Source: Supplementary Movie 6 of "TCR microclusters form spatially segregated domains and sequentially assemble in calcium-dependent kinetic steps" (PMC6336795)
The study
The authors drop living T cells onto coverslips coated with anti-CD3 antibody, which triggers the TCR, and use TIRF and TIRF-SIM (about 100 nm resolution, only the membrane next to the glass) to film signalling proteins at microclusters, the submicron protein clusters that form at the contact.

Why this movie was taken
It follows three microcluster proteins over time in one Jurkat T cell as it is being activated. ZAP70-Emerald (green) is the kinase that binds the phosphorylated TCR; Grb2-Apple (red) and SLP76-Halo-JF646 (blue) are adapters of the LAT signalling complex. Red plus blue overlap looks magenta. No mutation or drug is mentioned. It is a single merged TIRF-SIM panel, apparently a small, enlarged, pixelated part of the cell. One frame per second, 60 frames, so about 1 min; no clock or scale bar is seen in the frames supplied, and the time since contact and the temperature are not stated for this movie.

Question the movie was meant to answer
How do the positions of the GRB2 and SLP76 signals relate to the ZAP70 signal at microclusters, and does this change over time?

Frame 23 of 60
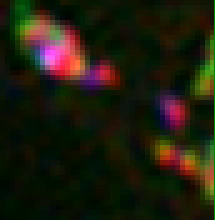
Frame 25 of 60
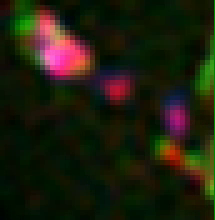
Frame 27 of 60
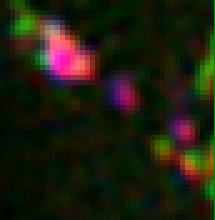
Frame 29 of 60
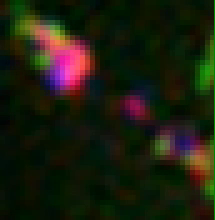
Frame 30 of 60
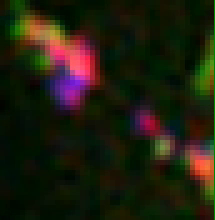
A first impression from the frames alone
SLP76-rich necks and a long-lived SLP76-rich stump at the release point. Seen: as pieces leave, the tip is Grb2-rich and the neck or stump is SLP76-rich (frames 23, 31, 39-42). From about frame 42 to 51 a SLP76-rich cap stays almost still at the outer end of the chain, with the Grb2-rich body behind it. That cap lies on the forward side of the body, whereas SLP76 trails in moving pieces, and it is nearly stationary, so sequential exposure explains it poorly. Established: SLP76 links to Nck, Vav, WASP and ADAP, hence to actin and adhesion. Inference: adapter stoichiometry is non-uniform, and an SLP76-rich subdomain may tether or hold the assembly before release.

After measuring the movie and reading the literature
SLP76-rich cap at one end of microcluster
In one of two signalling clusters in one activated T cell, the end from which small pieces break off became about twice as rich in the adapter SLP76, relative to Grb2, as the rest of the cluster and stayed so for about 30 seconds, but whether this cap holds, releases or merely marks that end was not tested.

What cannot be tested here comes first: there is no bead registration, no actin label, no mutant and no second movie with both adapters. The cap is one structure, in 1 of 2 clusters of one cell.

T cell receptor microclusters hold a ZAP70-marked receptor domain and a signalling domain with LAT, Grb2 and SLP76. In this movie pieces of signalling domain break away from one chain. From frame 31 to the end, the release end of that chain has about twice the SLP76:Grb2 ratio of its body and hardly drifts. A search without a preset window finds the same place in 30 of 30 frames. Before that, the SLP76 peak travels along the chain for some 25 s, then stops.

Optics explain it poorly. Nulls with uniform ratio reach at most 1.26 against an observed minimum of 1.46, an injected cap is recovered, and about 1.9 px of misregistration would be needed. A smaller static offset, of opposite sign, does exist; it accounts best for SLP76 'trailing' in moving pieces.

Several measurements go against a simple story. Short SLP76-rich tips occur in 4 of 29 earlier frames. Late in the movie one flank is nearly as rich as the end, and the second cluster does not repeat the pattern consistently. Necks are richer in SLP76 than both neighbours in 3 of 5 measured releases; in the other 2 the leading piece is as rich. Cap Grb2 falls and later recovers.

Function is untested. Pieces leave with the cap present. The one well-tracked piece then is slower than three others, 1.22 against 1.93-2.10 px/s, which corrects my earlier statement of similar speeds, but one piece nearing another cluster cannot show tethering.

The source paper is closer than I first wrote. Its Fig 4c,d shows SLP76 leaving microclusters faster than GRB2, and the text suggests actin pulling as one cause. Supp Fig 5 shows this chain before the cap. In fixed cells SLP-76 lies with actin at the periphery of LAT clusters (PMC4942584). A pulled, SLP76-rich end fits both and is my leading inference, at about 45%; holding of the assembly by SLP76 fits less well.

What remains new is modest: a live, within-cluster view of uneven adapter composition, in one example. Bead-corrected imaging of more chains with actin, and SLP76 mutants lacking Nck/Vav or ADAP sites, would decide whether it is general and what it does.

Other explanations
1) SLP76-rich tether that holds the assembly before release: about 12%. FOR: cap stays while pieces leave past it; the one well-tracked piece leaving with the cap present is slower (1.22 px/s, f42-52) than those before or as it formed (2.10, 1.95, 1.93). This is 1 against 3 pieces, and the slow piece is also approaching another cluster. AGAINST: release continues with the cap present (f39-43, f58-60); the paper finds SLP76 leaves faster than GRB2. No perturbation.

2) Local Grb2 loss, exchange or c-Cbl-linked turnover: about 20%. FOR: cap Grb2 falls from about 150-164 (f36-41) to 104-119 (f45-53) while body Grb2 is roughly stable. AGAINST: cap Grb2 recovers to about 140 at f54-59, cap SLP76 also falls from its peak; SLP76 arrived as a moving focus; Fig 4 shows the opposite order for whole microclusters.

3) Static misregistration: about 5% for the cap (wrong sign, about 1.9 px needed); it is the leading explanation of trailing and may add to some necks.

4) Sequential exposure: under 5% for the cap; lag null 1.01±0.06.

5) SIM artefact or unequal label behaviour: 5-10%; raw SIM data are not available.

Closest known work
Nearest: PMC4942584 (opened): PALM of fixed Jurkat cells; SLP-76 and actin at the periphery of LAT clusters. Same: SLP76 favours an edge linked to actin. Left as new: one-sided rather than ring-like, compared with Grb2, followed live as it arrives and stays, in one cluster. 

Source paper PMC6336795 (opened): SLP76 dissociates faster than GRB2 per microcluster; not resolved within a cluster. 

PMC6624021 (opened): LAT condensates lose Nck while Grb2 stays as they move inward; Nck/WASP clutch to actin; whole-condensate composition. 

PMC3160965 (opened): PALM of ZAP70 and SLP76 clusters; edge-connected pairs dominate later; no Grb2 comparison found. 

PMC5964120, PMC3795252, PMC12936205: abstracts only.

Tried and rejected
Uniform ratio with blur, shift, lag or noise (fails for the cap). Velocity-dependent lag for trailing (no clear dependence). A symmetric rim (opposite end poor, but one flank rich in f52-60). Repeat in the second cluster (not consistent). Movie 3 as repeat (no Grb2). 'Grb2-rich tip' as a rule (fails in 2 of 5 releases). My earlier statement that pieces leave at similar speeds with and without the cap (withdrawn: 1.22 vs 1.93-2.10 px/s).

